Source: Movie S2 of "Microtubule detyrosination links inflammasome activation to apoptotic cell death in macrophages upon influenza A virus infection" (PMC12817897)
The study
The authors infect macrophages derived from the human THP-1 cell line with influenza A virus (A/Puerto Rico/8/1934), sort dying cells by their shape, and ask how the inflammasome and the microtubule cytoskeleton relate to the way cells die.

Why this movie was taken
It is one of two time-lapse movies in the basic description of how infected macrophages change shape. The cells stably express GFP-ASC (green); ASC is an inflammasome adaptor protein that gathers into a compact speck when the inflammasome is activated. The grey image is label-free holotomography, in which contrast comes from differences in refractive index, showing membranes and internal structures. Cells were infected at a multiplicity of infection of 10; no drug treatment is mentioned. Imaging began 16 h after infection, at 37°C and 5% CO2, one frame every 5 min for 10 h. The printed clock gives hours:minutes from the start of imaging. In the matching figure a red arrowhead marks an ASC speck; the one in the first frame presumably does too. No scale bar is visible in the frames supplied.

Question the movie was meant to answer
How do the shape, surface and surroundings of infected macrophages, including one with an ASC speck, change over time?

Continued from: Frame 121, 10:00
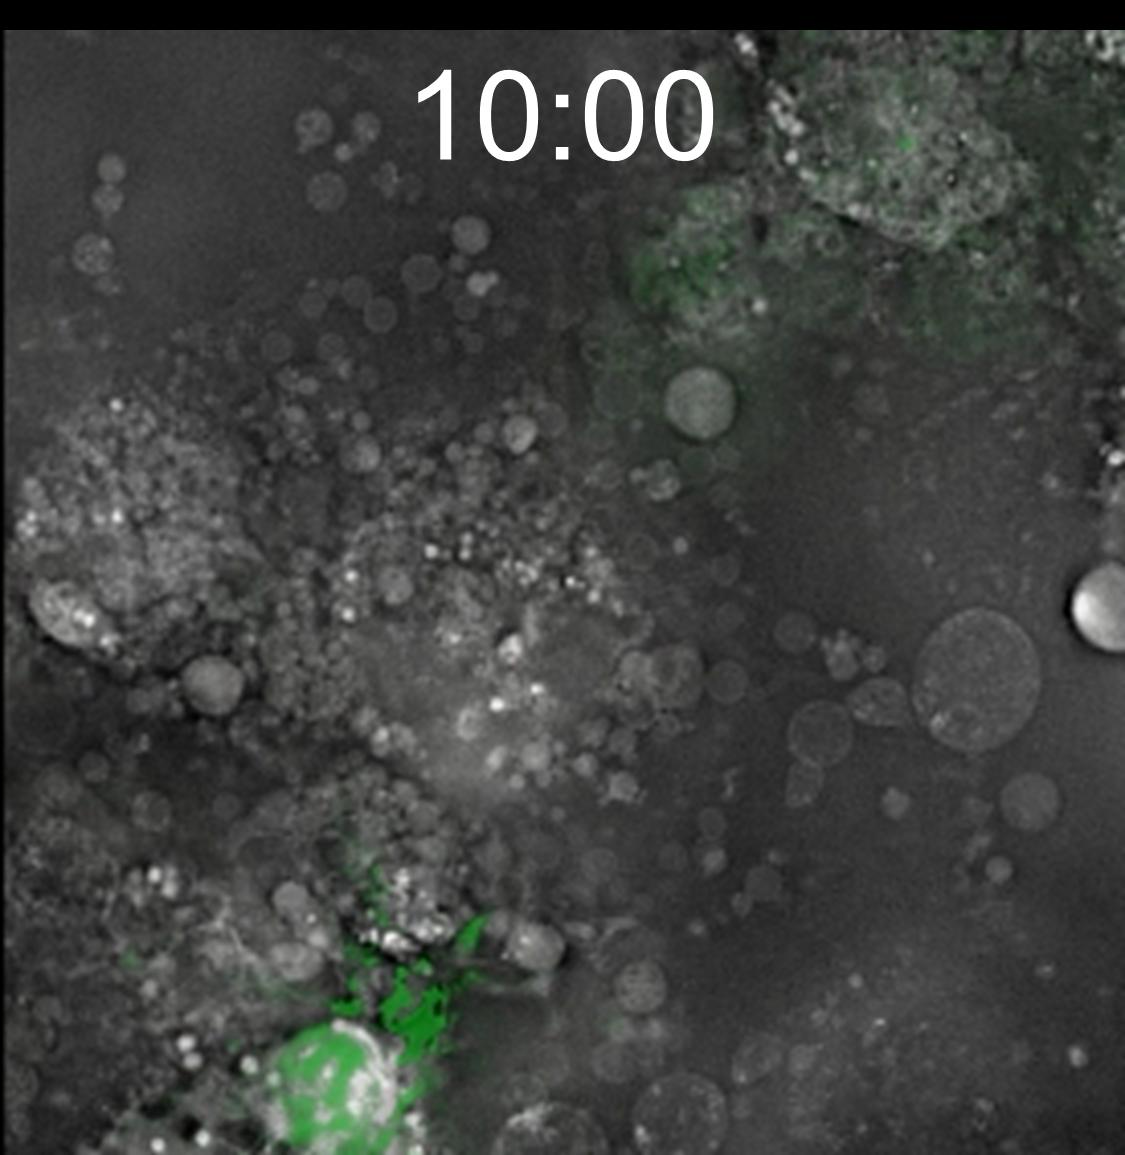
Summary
Influenza sensing can make ASC polymerise into a speck that activates caspase-1, and in other work gasdermin D pores and membrane rupture follow. Here, the marked macrophage already has a speck at 00:00, yet keeps two smooth nuclear envelopes, a rippling margin and changing vacuoles for hours. The speck fades over about 90 minutes, faster than ASC-carrying vesicles nearby, so bleaching alone does not explain it; focus, loosening or degradation could. The dense cell body draws inward from about 04:10, then rounds abruptly between 05:55 and 06:00 and becomes smooth and dense, probably by actomyosin contraction and loss of adhesion. The outline of its former lamella stays behind until it breaks up around 08:10. Bulb-tipped processes extend around 06:25–07:00, beyond that outline, and mostly retract or bead by 07:40. From about 08:50 its refractive index falls, leaving a granular remnant by 10:00, so its soluble contents probably escaped. An ASC-rich neighbour contracts and blebs at 01:35, looks smoother at 02:30–02:40, and later loses contrast and GFP-ASC signal. Dying neighbours leave ghosts and vesicles.

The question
The movie answers this partly. It clearly shows the order of changes in one speck-bearing macrophage: spread with a folded margin (00:00–03:40), compact and smooth with radiating threads (06:20), bulb-tipped processes (07:00), then a granular remnant (10:00). Its surroundings fill with vesicles, threads and ghosts, some left by its own retraction, others by neighbours. In the study's companion movie a cell swells and empties within about 15 minutes of its speck appearing, so the slow course here is different. Condensation, processes and a retraction footprint look apoptosis-like, and caspase-1 itself can start apoptosis when gasdermin D is missing (PMC6505044). The movie does not show when or where the speck formed, whether it caused this death, or when the membrane first leaked. With no caspase, gasdermin or dye readout, and one marked cell, the death type stays open.

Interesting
1. The marked macrophage condenses for nearly three hours before its contents escape. It may lose water and ions through small pores or channels while retaining macromolecules. The sequence is clear, the cause uncertain. Dyes and dextrans of graded size, with gasdermin D, gasdermin E or ninjurin-1 knockout, would test it.

2. Its bulb-tipped processes are transient; one becomes a sphere by 07:45 that bursts by 09:35, and the granular mass below forms similar bulbs after 08:25. They may package cytoplasm, perhaps including virus, into vesicles. Extension beyond the old cell edge favours active growth, but cargo is unknown. Live tubulin and actin labels, nocodazole, and vesicle sorting for viral RNA would help.

3. The body leaves a fixed outline with empty-looking vesicles inside it. This resembles the "footprint of death" of apoptotic cells (PMC12528690). I am confident that the outline persists, less that it is membrane. Surface imaging of a membrane dye, F-actin and annexin V, with ROCK1 inhibition, would test it.

